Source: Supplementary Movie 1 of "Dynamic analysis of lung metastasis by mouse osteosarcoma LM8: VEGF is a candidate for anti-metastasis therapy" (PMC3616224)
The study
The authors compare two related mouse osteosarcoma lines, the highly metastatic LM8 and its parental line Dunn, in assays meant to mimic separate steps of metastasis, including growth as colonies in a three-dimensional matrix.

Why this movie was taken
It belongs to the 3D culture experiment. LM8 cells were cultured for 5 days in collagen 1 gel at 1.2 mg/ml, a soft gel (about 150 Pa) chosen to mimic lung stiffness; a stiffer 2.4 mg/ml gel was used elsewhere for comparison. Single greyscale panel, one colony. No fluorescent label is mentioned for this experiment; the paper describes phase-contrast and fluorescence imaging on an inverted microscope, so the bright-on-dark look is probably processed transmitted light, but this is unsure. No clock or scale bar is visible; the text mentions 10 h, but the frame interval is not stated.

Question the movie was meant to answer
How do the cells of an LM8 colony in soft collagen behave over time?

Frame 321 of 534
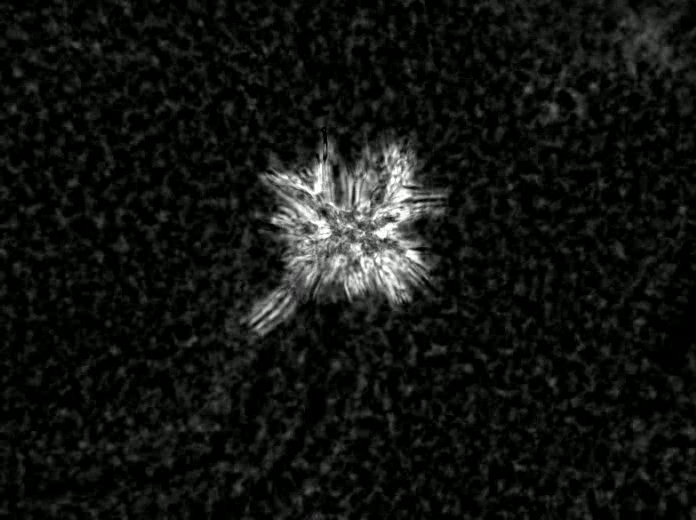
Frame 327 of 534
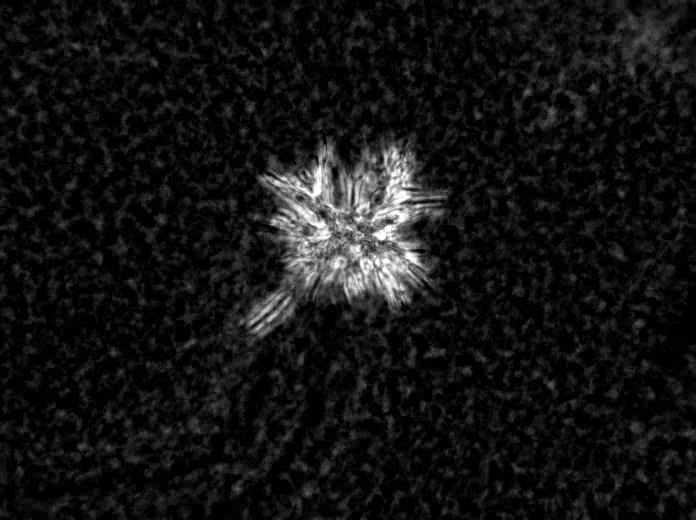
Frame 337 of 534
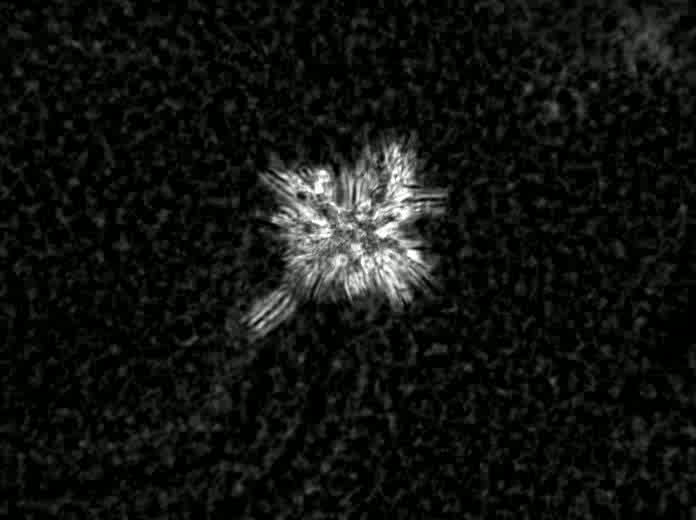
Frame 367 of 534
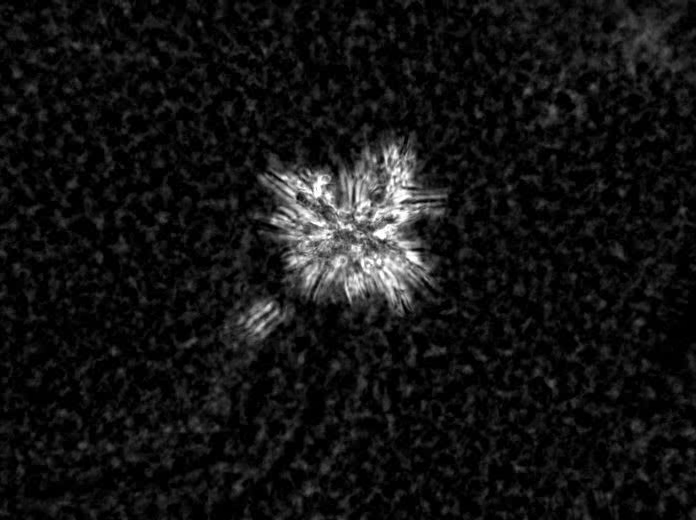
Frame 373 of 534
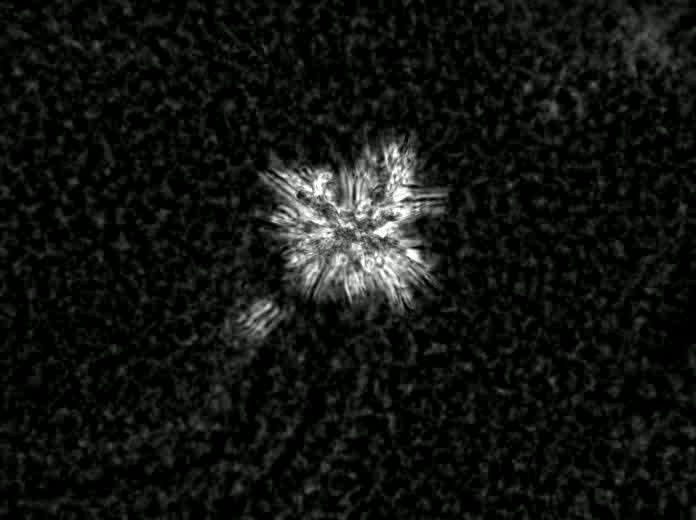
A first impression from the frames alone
Two separate arms let go almost together after a long stable period. Seen: both arms persist for about 320 frames. The base of the long arm then dims abruptly between 319 and 321, and the thin upper process fades at its tip by 327 and has collapsed by 334-337. In the same short window a dark round spot becomes clear beside the upper-left arm. Right-flank processes keep their reach, so a whole-field focus jump does not explain the shape losses. Inference: a shared cause is possible, such as a pulse of contraction in the core, redistribution of tension through the colony or gel after the first release, or a brief disturbance of the culture. The notes treat the releases as local and independent; their timing leaves that open. Two events can coincide by chance.

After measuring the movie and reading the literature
Two colony arms collapse two images apart
In one mouse bone-cancer colony in soft collagen, one arm cell broke away and, two images later, a separate process on another side pulled in and later partly regrew; both changes are real, but a single such pair cannot show that they share a cause.

This concerns one pair of arm losses in one colony. The tests that would show a shared cause, clustering across many colonies and cutting one arm, could not be run.

LM8 osteosarcoma cells in soft collagen stretch radially from the colony into the gel. Two of these arms are lost close together. Both losses are real. The file repeats each image about five times. In the long lower-left arm the base brightness, after a slow early decline, is flat from 253 to 318 and drops in one step at frame 321; the tip stays put and the rear creeps outward until the cell lies free. The upper process is intact at 328, has lost its tip in the image starting at 331 and is a knobbed stump by 336-338. The gap is two to three images, perhaps 11-17 min if the file spans the 10 h in the text. The dark spot deepens with the upper collapse but was visible before. Frame hops and brightness jumps occur throughout the movie, the gel looks steady at 323 and 333, and other arms keep their reach.

The two are different events. One is a cell separating from the colony. The other is a retraction that partly regrows. A blind scan for large losses finds only three episodes, the third being the freed cell rounding at 488-498 with no partner. A gap of two images or less has probability 0.046 for two random events and 0.134 for the closest pair of three. Because the pair was chosen after being seen, chance remains a good explanation.

Some measurements speak the other way. The core moves away from the lost arm by about 0.4 px, its largest shift among 100 time steps, at 323. Gel beside the upper process moves outward by 0.15-0.20 px, again rank 1, at 328-338. These suggest that both arms carried tension. They do not show that one release caused the other: the windows overlap, the gel in front of the broken arm is still (rank 90), and the core makes an equal opposite shift at 193 with no release. The core's direction should slacken the upper process, not overload it (inference).

The paper already states that this movie shows LM8 cells detaching and marks the long arm in Fig. 2c; the passages read do not discuss the second process or timing. Abrupt rear release with recoil is known for single cells, and spheroids are known to tension collagen. Seen: two losses, their order and small shifts. Untested: any common cause. My verdict is two ordinary events, probably coincident.

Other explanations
1. Redistribution of tension through the colony after the first break (about 20%). For: order, short delay, core shift away from the arm, near-simultaneous gel movement at the upper process. Against: the core moves up and right, which should slacken the upward process rather than overload it (inference); gel in front of the broken arm does not move; other arms keep their reach, although the right process shifts slightly upward (0.23 px, rank 3 at 323). Slackening that provokes retraction remains possible.
2. A pulse of contraction in the core (about 5%). For: colony area drops about 2-4% from 328-333 to 338. Against: most of that can be the lost process; the motion map shows the core translating, not converging; gel near the upper process moves outward, not inward.
3. Brief disturbance of culture or stage (about 7%). For: frame hops, and brightness jumps at 328 and 338. Against: similar hops elsewhere without events; gel steady at 323 and 333.
4. Focus, compression or splice artefact of the shape losses (about 3%). Against: losses last 200 frames or partly reverse only slowly, the upper loss precedes the 338 jump, neighbours are unchanged. The sub-pixel shifts are more exposed to this than the losses.
5. Rounding for division, or blebbing and death, as each cell's own mechanism: untested (no nuclear label). Regrowth argues against death of the upper cell. Compatible with chance timing.

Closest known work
NEAREST OPENED: PMC6414652 (opened, passages): single cells in soft fibre matrices stretch the matrix, then trailing-edge adhesion failure gives sudden recoil and forward movement. Same: long hold, abrupt rear release, elastic recoil. Differs: single cells, fast forward jump with strong matrix recoil; here a cell leaves a colony, its rear creeps, and recoil is below half a pixel. Left as new: only the timing of two arm losses and the tiny recoil in one colony.
PMC3616224 (source, opened): reports the cell detaching; no timing, no second process.
PMC6863396 (opened, passages): rapid rear retraction in 3D matrix by RhoA feedback; no colony.
PMC4896628 (opened, passages): spheroids put collagen under tension; laser cutting shows recoil, macroscopic cuts reduce invasion. Does not time cell releases against each other in the passages read.
PMC5304230 (opened, passages): single cells detach from melanoma spheroids in collagen, a larger fraction at acidic pH; counts, not timing.
PMC12369984 (opened, passages): cells leaving breast spheroids switch rapidly between blebbing, filopodial and other forms.
PMC4791242 and PMC7192581 (opened, passages): collective contractility of spheroids in collagen; nothing found on paired arm losses.
PMC11078555 (not opened): contractility modes and cell escape from spheroids.

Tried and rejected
First kymograph line missed the long arm and was redrawn (replaced by). One script failed on a library argument. First local gel tracking, without jitter correction, already showed the upper-left gel at -0.35 px at 338, above its 95th percentile of 0.25; my first reading of 'no clear recoil' was too strong for the upper side and is replaced by a check. Uncorrected core displacement (up to 0.9 px) partly follows frame jitter and focus and was regressed on them. An imposed core shift of 0.4 px was read back as 0.28 px, so small shifts are detected but underestimated. At the break, gel left of the arm ranks 1 of 100 at 318, but the far-left gel does too, so it is not local. Three searches on synchronous or coupled detachment and colony escape gave no direct match.

